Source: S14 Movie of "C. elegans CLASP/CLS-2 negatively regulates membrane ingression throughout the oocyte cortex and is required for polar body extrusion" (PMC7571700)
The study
The authors film live oocytes during meiosis I, in controls and in animals lacking one of three proteins needed for normal meiotic spindles (CLS-2, KLP-18 or MEI-1), and ask how the spindle relates to the contractile ring that pinches off the polar body.

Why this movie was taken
It is one of two example movies of myosin in cls-2(or1948) oocytes, a putative null allele of the CLASP family gene cls-2; matching movies exist for controls and the other two knockdowns. The oocyte was imaged outside the mother. Green is NMY-2::GFP, the non-muscle myosin II heavy chain, which marks cortical actomyosin and the contractile ring; magenta is mCherry::H2B, which marks chromosomes. Left panel: both channels; right panel: NMY-2::GFP alone, same view. Spinning disk confocal z-stacks (1 µm steps) were projected in 3D and rotated to look down on the place where the ring would form. Stacks were taken every 10 s; 30 frames, so about 5 min if none were skipped. No clock or scale bar is visible in the frames seen.

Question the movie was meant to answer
How is myosin arranged near the chromosomes in this mutant, and how do its arrangement and the chromosomes change over time?

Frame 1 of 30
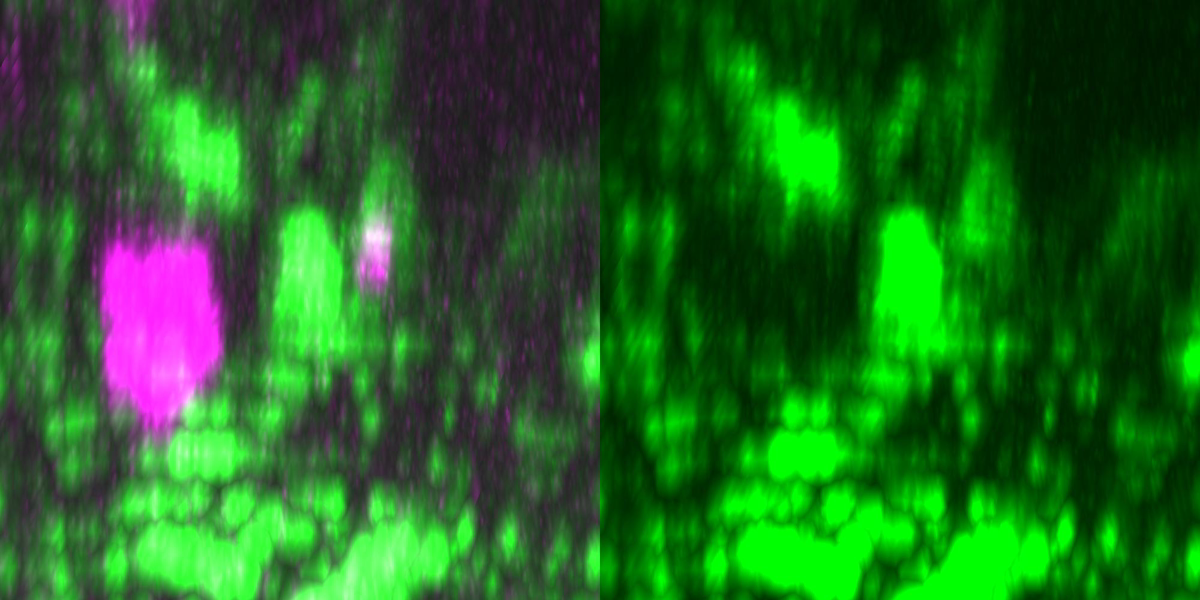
This is the cortex of a C. elegans oocyte in meiosis I, viewed toward the site where the first polar body should pinch off. Normally a small acentrosomal spindle sits against the cortex, and RhoA activity drives actomyosin contraction across the oocyte at anaphase. In this study's control movies, NMY-2 starts as separate patches around a cleared zone at the chromosomes, then gathers into a ring and constricts between two chromosome sets. CLS-2, a CLASP, is needed for spindle microtubule stability and bipolarity, but it also limits membrane ingression over the whole oocyte (PMC10569601), so its loss tests ring assembly with both the spindle and the cortex altered.

Here NMY-2 is already concentrated in foci and larger patches, so the cortex is probably contractile. Several heavy patches lie around one large H2B mass, leaving a myosin-poor area at the chromosomes, while the densest accumulation lies some distance away. There is no continuous ring, but controls also begin patchy, so this is not yet abnormal. The chromosomes show no two matched sets. A small H2B body beside one patch, about a third of the mass's width, is most likely a sperm nucleus on the oocyte surface: similar bodies cling to other ex utero oocytes in this study, including ones that segregate normally. A stray chromosome is possible. The axial stretching makes true shapes and depth uncertain.

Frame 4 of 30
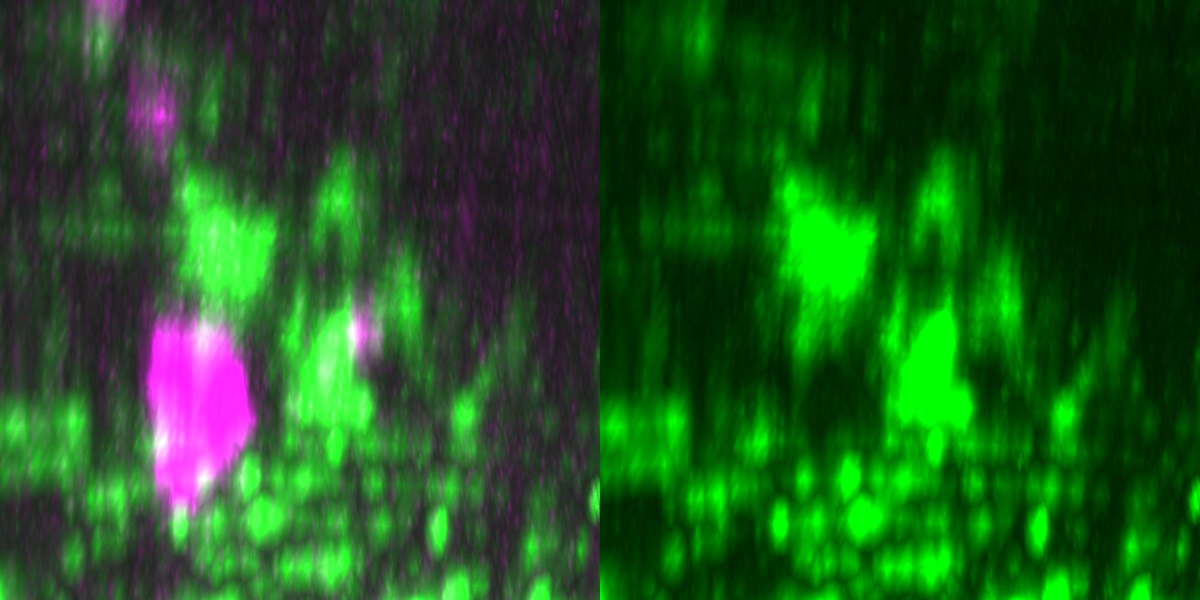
Myosin remains in separate patches around the chromosomes instead of joining into a ring, over roughly 30 s if no stacks were skipped. In the last step the H2B mass, its two largest neighbouring NMY-2 patches and the rest of the view jump together along the stretched axis. A refocus or a movement of the whole oocyte would do this, so it is not chromosomes travelling through the cytoplasm.

Against that shared motion, one large patch enlarges steadily, while the other grows for one stack and then shrinks back. Both end slightly closer to the chromosomes, and the small H2B body comes to lie against one of them. Local actomyosin contraction could draw the patches in, though a change in tilt could too. On another side, the myosin patch beside the chromosomes shrinks and breaks into small foci. One of the distant dense accumulations also fragments before the shift; the other simply leaves the view, so its absence is not disassembly.

The main mass narrows slightly but does not split. A second, fainter H2B body is now clearly in view. It is similar in size to the first, which fits sperm nuclei on the oocyte surface better than chromosome fragments of varied size.

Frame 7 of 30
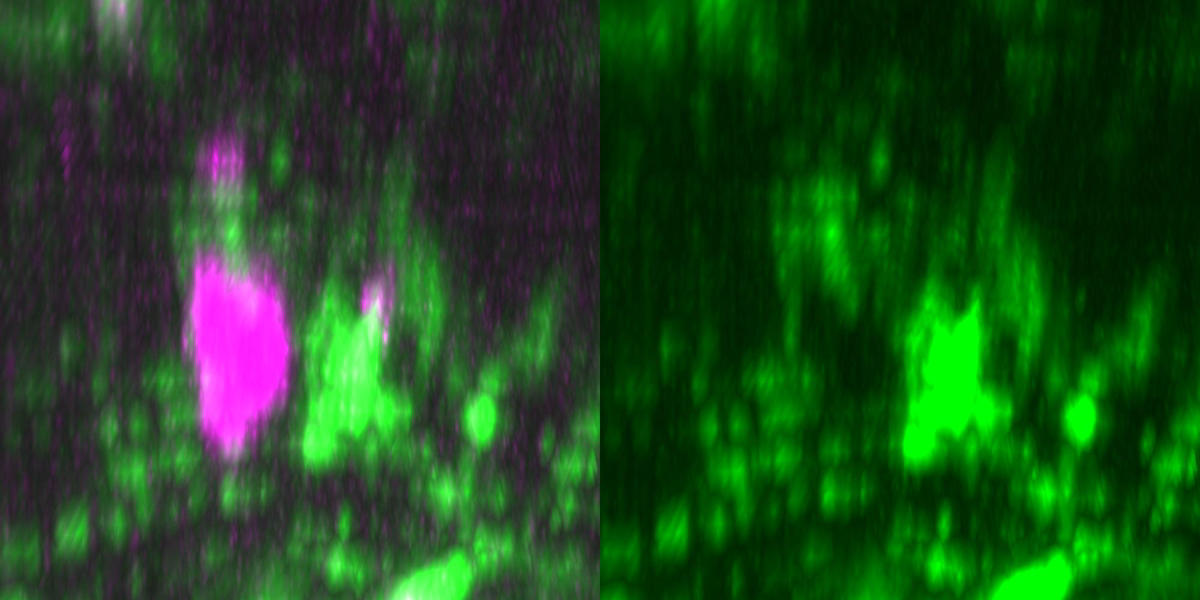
Cortical myosin around the chromosomes is remodelling patch by patch, not building toward a ring. One of the two large NMY-2 patches flanking the main H2B mass is still strong one stack later, then shrinks to a small core and finally to faint, diffuse signal, all in about 20 s. It fades in place, so this is probably myosin disassembling or dispersing after a local contraction, although sinking out of the bright cortical layer could add to the loss. The other patch persists and lengthens alongside the chromosomes, with the small H2B body still at its edge. Neighbouring patches therefore assemble and disassemble out of step.

As the first patch collapses, the fainter H2B body beyond it comes much closer to the main mass. If it is a sperm nucleus stuck to the surface, contracting cortex between them could have carried it in; tilt could also shorten that gap. The main mass remains undivided. A dense accumulation at the edge of view is mostly entering the field, so it need not be new assembly.

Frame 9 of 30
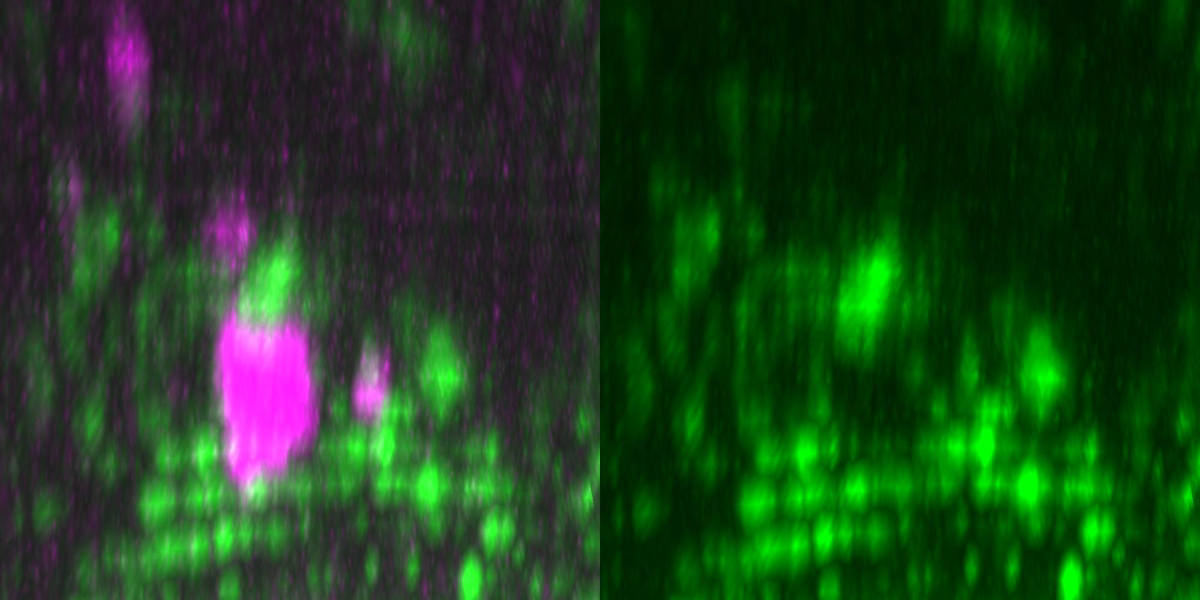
The myosin around the chromosomes has turned over again, with one patch collapsing as another builds. The large NMY-2 patch between the main H2B mass and the small H2B body shrinks to a compact core in one stack and is reduced to scattered foci by the next. As it goes, the small body moves closer to the main mass. A local contraction followed by myosin release would explain both, although a change in tilt could contribute.

Meanwhile, the faint myosin left between the main mass and the second H2B body condenses into a bright patch abutting the chromosomes. The site that lost myosin earlier can therefore recruit it again, so contractility is probably pulsatile there. There is still no stable ring.

The whole view shifts along the stretched axis in the last step, by refocusing or movement of the oocyte, carrying the distant accumulation out of view and another separate H2B body into it. That body is again about a third of the mass's width, so it adds to the likely sperm nuclei on the surface and is not evidence that chromosomes are scattered; the main mass remains undivided. The foci beside it form straight rows that probably reflect z-sampling, not myosin cables.

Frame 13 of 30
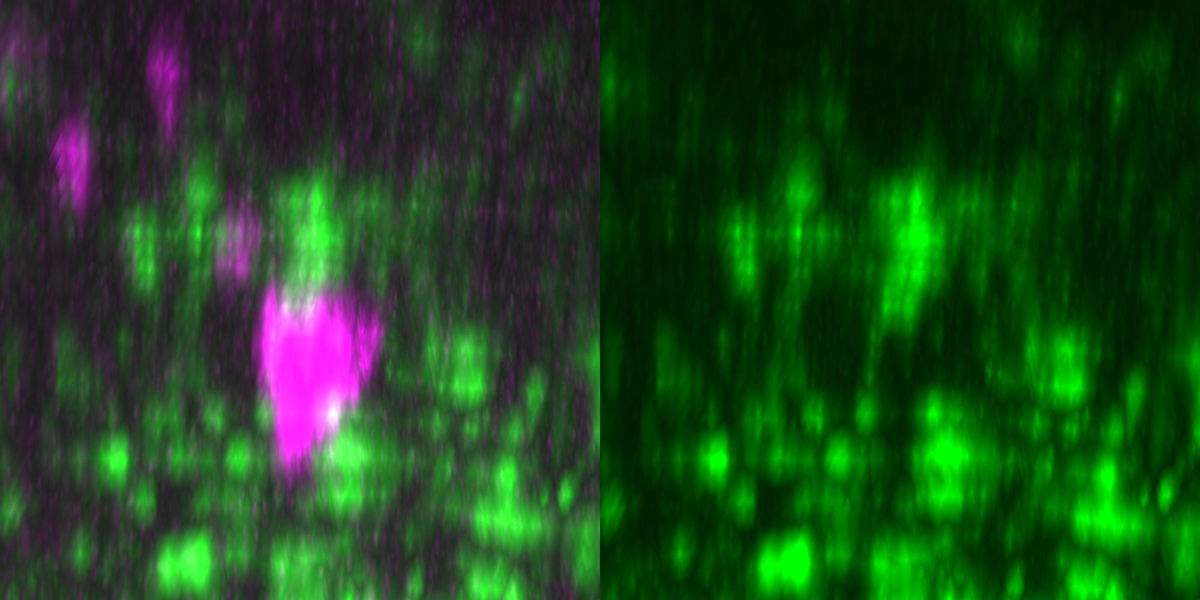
Myosin continues to rearrange into patches on two sides of the chromosomes, still without a ring. The patch that re-formed against the chromosomes lasts all four intervals (about 40 s) and enlarges, so not every patch collapses as quickly as the earlier ones. On the opposite side, smaller foci give way to a large patch abutting the tapering end of the mass, probably through coalescence and new recruitment. These flanking patches remain unconnected, so contractility persists without enclosing the chromosomes.

The small separate H2B body comes to overlap the main mass. Its gap narrows, closing fastest between the second and third stacks, until the body appears as a lobe on the mass. It is probably a sperm nucleus crossing the line of sight, so this need not be a chromosome rejoining the others, though that cannot be excluded. The myosin patch between them was already gone, so contraction of that patch cannot account for the whole approach; wider cortical flow or tilt could. The other small bodies stay apart, so nothing gathers them generally, and the mass still shows no two separating chromosome sets.

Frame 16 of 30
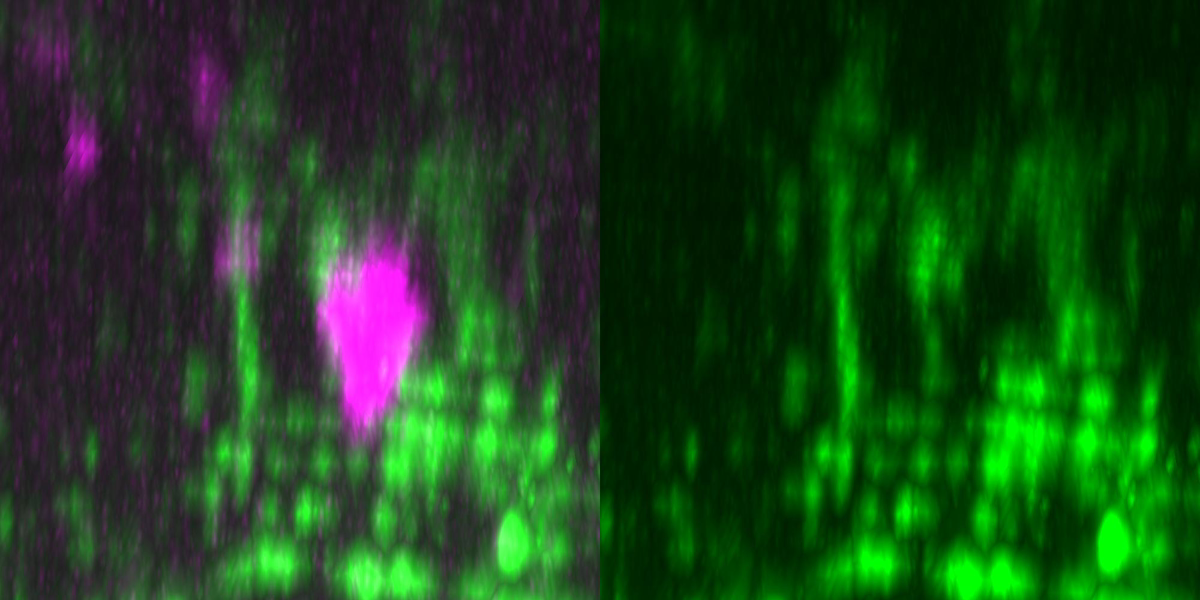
Myosin on one side of the chromosomes is consolidating into a long, continuous band, the first structure here that resembles part of a ring. It begins as a faint thread, sharpens one stack later, and then lengthens and brightens over about 20 s, probably as NMY-2 filaments align and more are recruited under tension. A cortical fold seen edge-on is plausible, since cls-2 oocytes form abnormally deep ingressions (PMC10569601), but the band lies along the stretched z-axis, so its true length is uncertain.

The patch abutting the chromosomes shrinks and fades, while the one by their tapering end disperses into foci, then refills as a broader cluster. With weaker myosin on the far side, these partly outline a myosin-poor area around the mass, still with gaps.

The overlapping small H2B body can no longer be told from the undivided mass. Mass and band shift together without narrowing the gap, so there is no clear constriction. The second H2B body stays nearly still and the band comes to overlie it; a sperm nucleus on the outer surface could lag like this, and differing depth or tilt could contribute.

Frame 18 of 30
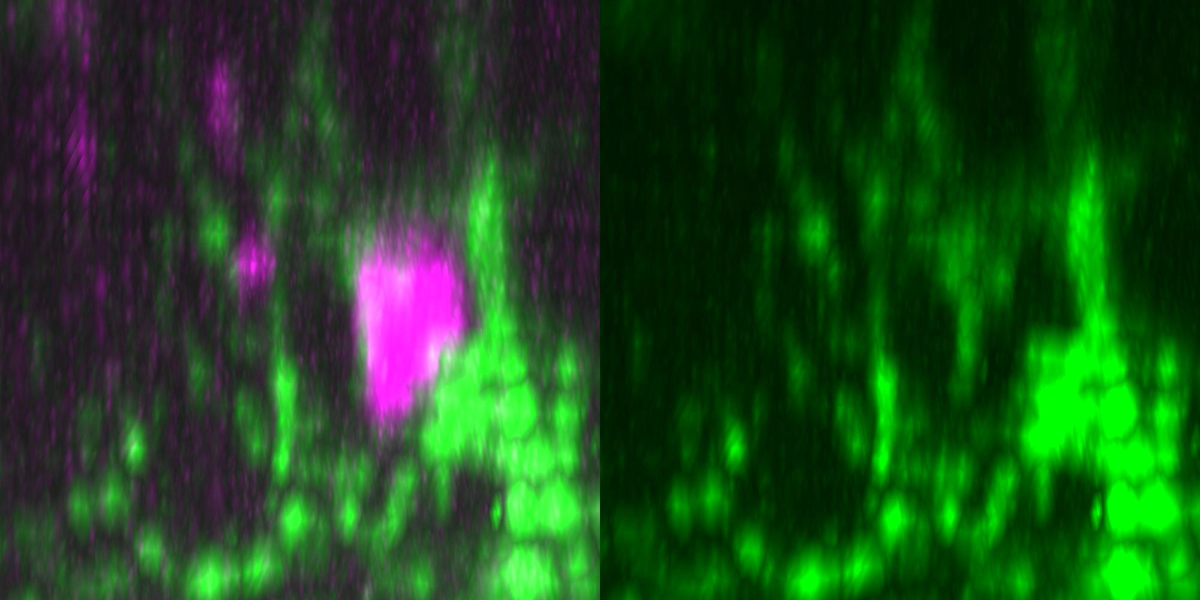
Contractility has become lopsided, with myosin now concentrating on the side of the chromosomes opposite the first band. The area of bright NMY-2 in view more than doubles in about 20 s. The cluster by the tapering end compacts into a dense patch against the H2B mass within one stack, then thickens. Above it, weak, diffuse myosin sharpens into a second band over the two intervals. The overall shift is toward this side, so material entering the view is an unlikely explanation; recruitment and coalescence are more likely, though tilt could stack signal.

The first band meanwhile thins to a short bright segment, so it did not mature into a ring. The patch abutting the chromosomes fades further.

The mass and the first band move together toward the dense myosin, while the small H2B bodies move much less. Cortical flow toward the stronger contraction could produce that gradient, as could rotation, or the small bodies may be sperm outside the oocyte that do not follow its interior. The mass nears the second band and becomes blunter but stays undivided. Myosin flanks it on two sides without a closed ring.

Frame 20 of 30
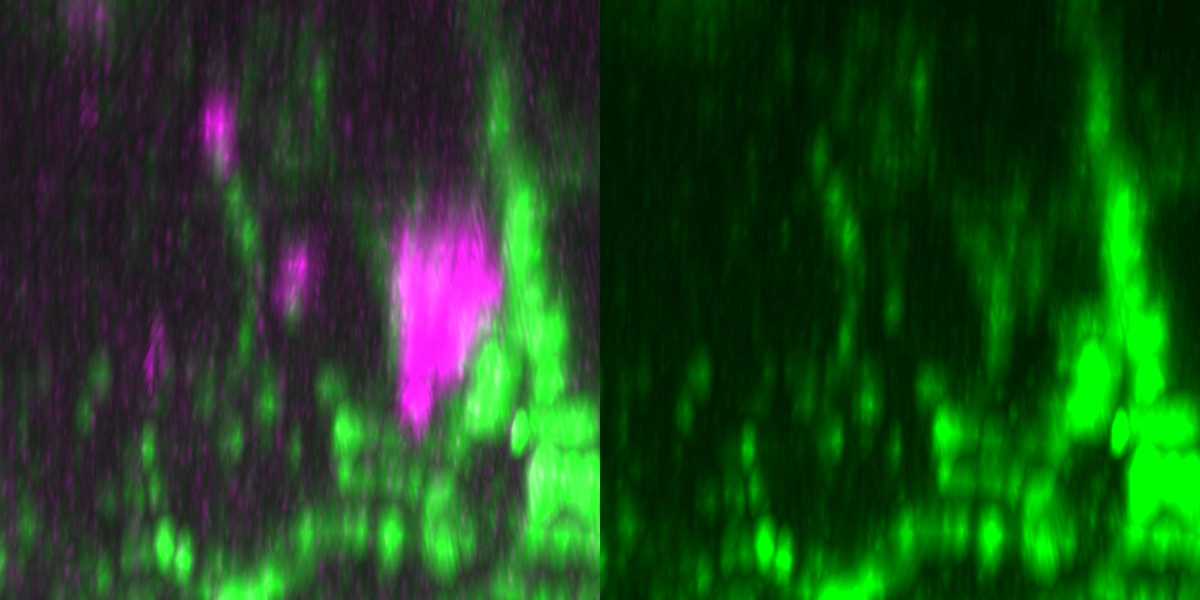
Myosin on the heavily contractile side is reorganising from a compact patch into a longer band, while the band opposite breaks down. The second NMY-2 band brightens and extends in both directions alongside the chromosomes over about 20 s. The dense patch by their taper merges with it at first, then, mostly in the last 10 s, shrinks to an oval body with a gap between them. Some of the patch's myosin may have flowed into the band, but local release plus new recruitment would look the same, and tilt could open the gap.

The first band survives one stack, then is lost to scattered foci, perhaps condensing into one of them. Beyond it, farther from the mass, separate foci line up into a new thin strand that runs from a distant H2B body. The cortex there can still assemble lines of myosin, but not next to the chromosomes, so the flanking bands do not meet as a ring.

The mass, the neighbouring H2B body and the second band move together, favouring bulk cortical or oocyte movement over the mass being pulled into the band. The more distant H2B body follows a different path, as expected if some of these bodies are sperm at other depths, though rotation or local flow could contribute. The taper sharpens into a small lobe, but the mass stays undivided.

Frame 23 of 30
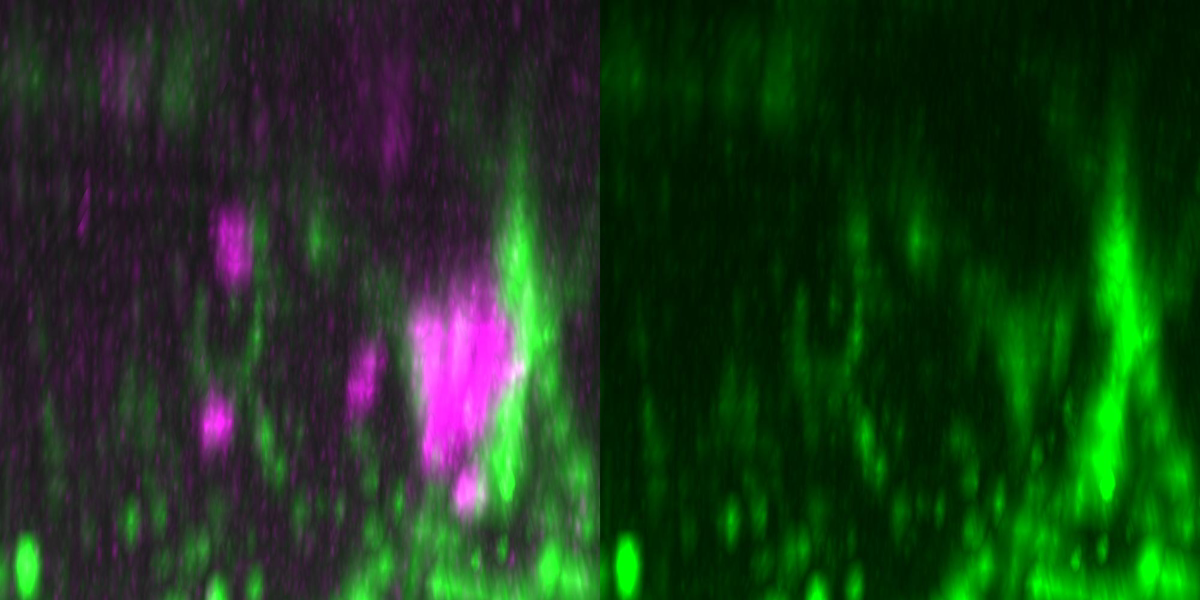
Contractile myosin has condensed into one narrow band directly against the chromosomes, still on one side only. The oval patch by the taper first spreads into the second band within one stack, so the gap that had opened between them was brief. Over the next 20 s this inner myosin draws out along the flank of the H2B mass, while the outer part of the band breaks into weak foci. By the last stack the mass and band touch. Local contraction and filament alignment would explain this, but tilt could also bring them into overlap.

The lobe at the taper becomes a separate small H2B body, with a clear gap by the second interval. Myosin reaches one side of that gap but is weak within it, so a ring is unlikely to have cut the body off. It has the size of the other small bodies, so it is probably a sperm nucleus emerging from overlap with the mass, perhaps the one that overlapped it earlier.

Another small body becomes distinct. On the side away from the band, the nearest body draws nearer, its separation from the mass falling by about a third in 30 s, so bulk movement is not the whole story. In the last step everything also jumps along the stretched axis, and the distant accumulation is lost partly by leaving the view. Weak strands on the far side do not complete a ring.

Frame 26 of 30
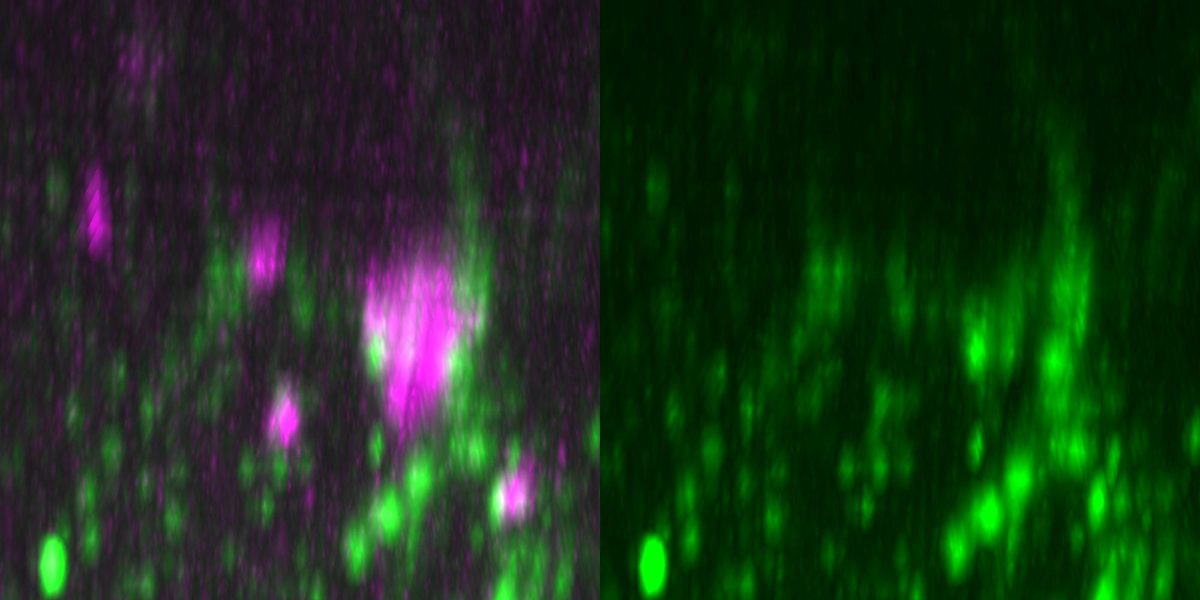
The single band beside the chromosomes weakens, so myosin again disperses before any ring has closed. The band stays strong for one stack, thins in the next, and by the last is a dim strand with foci. Its lower end goes first, giving way to diffuse myosin around the taper of the H2B mass. Beyond the taper, a separate file of patches sharpens, and a new focus appears on the mass's opposite flank. This fits local filament disassembly with renewed assembly nearby; sinking or tilt could add to the dimming.

The small body at the taper touches the mass again, then lies well clear, where the band's lower end had been. The nearest small body on the other side comes to overlap the mass and is lost in it or hidden. Mass and band shift together, opposite to the small bodies, so one bulk translation cannot explain this. It is what would be expected if the oocyte's chromosomes and cortex move under sperm that lie outside, though regional cortical flow or rotation could also do it. The main mass still shows no anaphase-like split.

